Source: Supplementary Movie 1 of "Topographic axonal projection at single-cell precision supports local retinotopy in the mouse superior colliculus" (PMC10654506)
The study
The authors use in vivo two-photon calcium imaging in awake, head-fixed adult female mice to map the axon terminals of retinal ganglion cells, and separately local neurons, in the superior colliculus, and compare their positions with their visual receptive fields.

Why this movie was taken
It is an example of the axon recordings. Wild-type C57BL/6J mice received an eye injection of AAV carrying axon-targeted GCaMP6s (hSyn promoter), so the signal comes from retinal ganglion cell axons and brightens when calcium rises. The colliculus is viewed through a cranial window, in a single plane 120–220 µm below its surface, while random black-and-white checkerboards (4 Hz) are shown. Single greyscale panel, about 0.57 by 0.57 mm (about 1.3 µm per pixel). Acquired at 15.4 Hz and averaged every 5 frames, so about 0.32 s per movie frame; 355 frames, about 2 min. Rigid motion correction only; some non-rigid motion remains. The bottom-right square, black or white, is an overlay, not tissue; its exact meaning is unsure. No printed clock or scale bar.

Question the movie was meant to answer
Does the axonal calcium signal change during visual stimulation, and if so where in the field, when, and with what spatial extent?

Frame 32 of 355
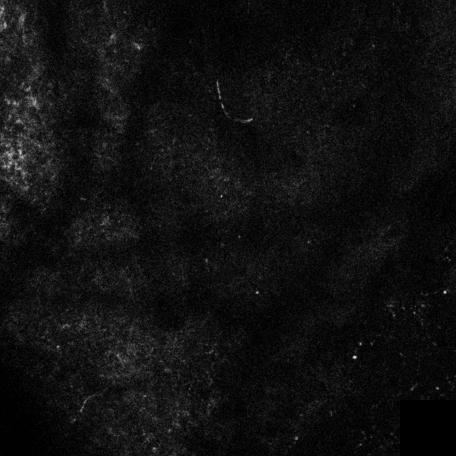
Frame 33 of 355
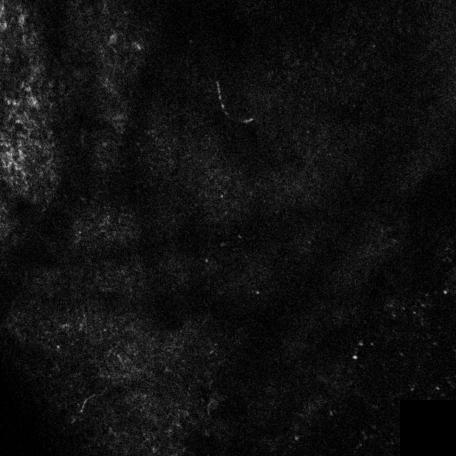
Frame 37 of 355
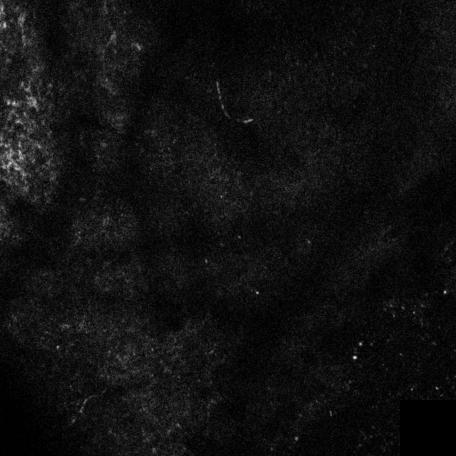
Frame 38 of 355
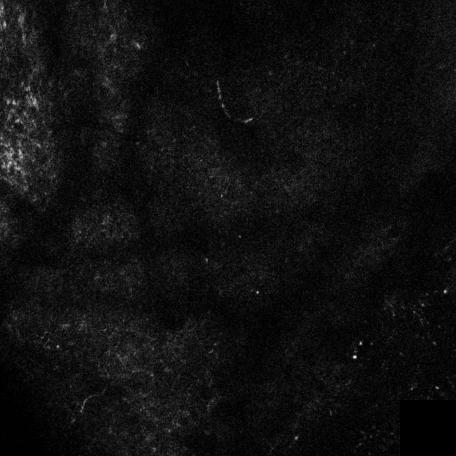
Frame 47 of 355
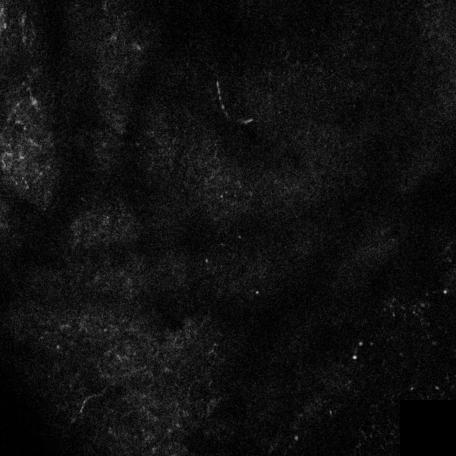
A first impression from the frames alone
One terminal patch switches between a high and a quiet state lasting tens of seconds while the stimulus marker is unchanged. Seen: the edge patch is high after the overlay turns white, collapses over its whole length near frames 93-98, stays near its early level until about frame 195 apart from small rises and one short burst, then stays high to the end. Other groups keep responding throughout. Established: checkerboards at 4 Hz change far faster than this, and GCaMP6s decay is about a second, so neither explains a 30 s quiet state. Inference: the patch's receptive fields may move on and off the stimulated or lit region as gaze settles at a new position, or behavioural state may gate a subset of retinal boutons. Random checkerboard content alone should not be absent from one region for half a minute.

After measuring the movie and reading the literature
Nerve-ending patch goes quiet, perhaps when gaze shifts
While a mouse watched a flickering screen, one patch of eye-to-brain nerve endings switched off for about 32 seconds and then back on while most of its neighbours stayed active, perhaps because that patch views the very edge of the screen and the eye had turned, though eye position was not available to test this.

The event is real and large, but it is one quiet epoch in one patch of one movie. Its cause is not tested, because no eye, running or second-colour record comes with it.

Seen: retinal terminals at the posterior-medial edge run high from stimulus onset, fall around frame 96, stay near pre-stimulus level for about 32 s, and return around frame 195.5. All 20 patch tiles change by more than 30%; 287 of 299 other tiles change by less than 10%, and the 12 exceptions lie beside the patch. All 15 sub-blocks switch within about one frame, and the fall decays in about 0.7 s, as an abrupt end of firing would. The bouton pattern persists across the switches, which argues against a focus shift.

Two facts complicate the first reading. The patch was also high for about 4 s before the stimulus, under uniform grey. And after falling it was low at frames 43-46, then responded fully to stimulus onset with everything else. So a low level alone does not mean the patch is looking off the screen.

The paper's own map makes gaze the leading idea. The movie is the recording of Figs 2 and 3. Extrapolating from all 21 mapped patches puts this one at azimuths of about -29 to -37 degrees; the screen ends at -36.5. A horizontal shift of 8-10 degrees would carry it off the screen, and head-fixed mice make saccades of about that size. In the same laboratory blinks and saccades occur at 0.06 Hz. When the grey bout ended, 8-11% of other tiles brightened together, as a saccade over a static scene could cause. Tissue motion is raised at the switches (p = 0.006), but that fits arousal too.

Against gaze: the paper's patch #3 has two parts, and they behave oppositely. Neighbour #11, at -25.5 degrees, never drops, so the screen edge would have to settle just between them. No wider event marks frames 96 or 196. The test of graded recruitment was uninformative. I put gaze at about 60%. State gating or something covering that corner of the visual field are the main alternatives.

The paper reports neither the event nor gaze in anything I opened. It eliminates cells with receptive fields on or beyond the screen border. The closest work, from the same laboratory, measured eye movements and set aside their effect. What is left is modest: an example of a terminal region at the mapped screen edge that can be quiet for half a minute, a caution for maps made without eye tracking.

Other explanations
Behavioural-state gating of retinal boutons (~15%): known in axons, either sign, also in darkness; the raised tissue motion fits it equally, and it handles the grey high bout easily. Against: all 20 patch tiles switch together and 287 of 299 others change <10%, unlike the mixed cell-by-cell effect reported. 
Something else in that corner of the visual field: eyelid, whisker, paw, screen frame, off-screen light (~12%): fits the local effect and the grey bout; inseparable without an eye camera. 
Local two-state firing or terminal gating unrelated to gaze (~6%): fits all traces; needs a ~65 x 260 um region to switch within a frame. 
Tissue shift or focus (~4%): motion is raised at several switches, but bouton pattern persists, neighbours stay, decay is 0.7 s and rise one frame. 
Bleaching, scaling, splice (<1%): reversible and local. 
Checkerboard content alone (~2%): independent 4 Hz fields are not absent from one region for 32 s.

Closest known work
Nearest: PMC10624425 (opened; same laboratory, optic-tract recordings in awake mice, same screen extent). Same: eye movements measured, saccades mainly horizontal, blinks and saccades 0.06 Hz; effect on ganglion cells considered negligible, spatial analysis avoided because of eye movements. Differs: no terminal imaging, and the passages read show no region dropping out. Left as new: a visible example of one terminal region at the mapped screen edge quiet for ~32 s. 
PMC7427318 (opened): retinal boutons vary with running and pupil size; cell-by-cell, not a retinotopic block. 
PMC8747496 (opened): head-fixed mouse saccades ~10.9 deg temporal; no retinal terminals. 
PMC9445019 (opened): retinal axons in colliculus with pupil tracking when awake; passages read do not report this. 
PMC7318612 (abstract only): z-motion artefact in synaptic imaging.

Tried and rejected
Graded nasal-first recruitment: right direction (162-165 outer 0.20, inner 0.49; 150-153 0.10, 0.40) but 95th-percentile rho of ordinary fluctuations is 0.72-0.74: uninformative. Multi-tile jumps at 96 and 196: absent. Tissue motion: raised on average (p = 0.006) but not at 196 (rank 0.56), and does not separate gaze from arousal. First draft claims withdrawn: that the low state before the stimulus means off-screen (a check contradicts it), and that all neighbours are unaffected (12 of 299 tiles change >10%). Focus change, drift, duplicated frames: tested, not the cause.

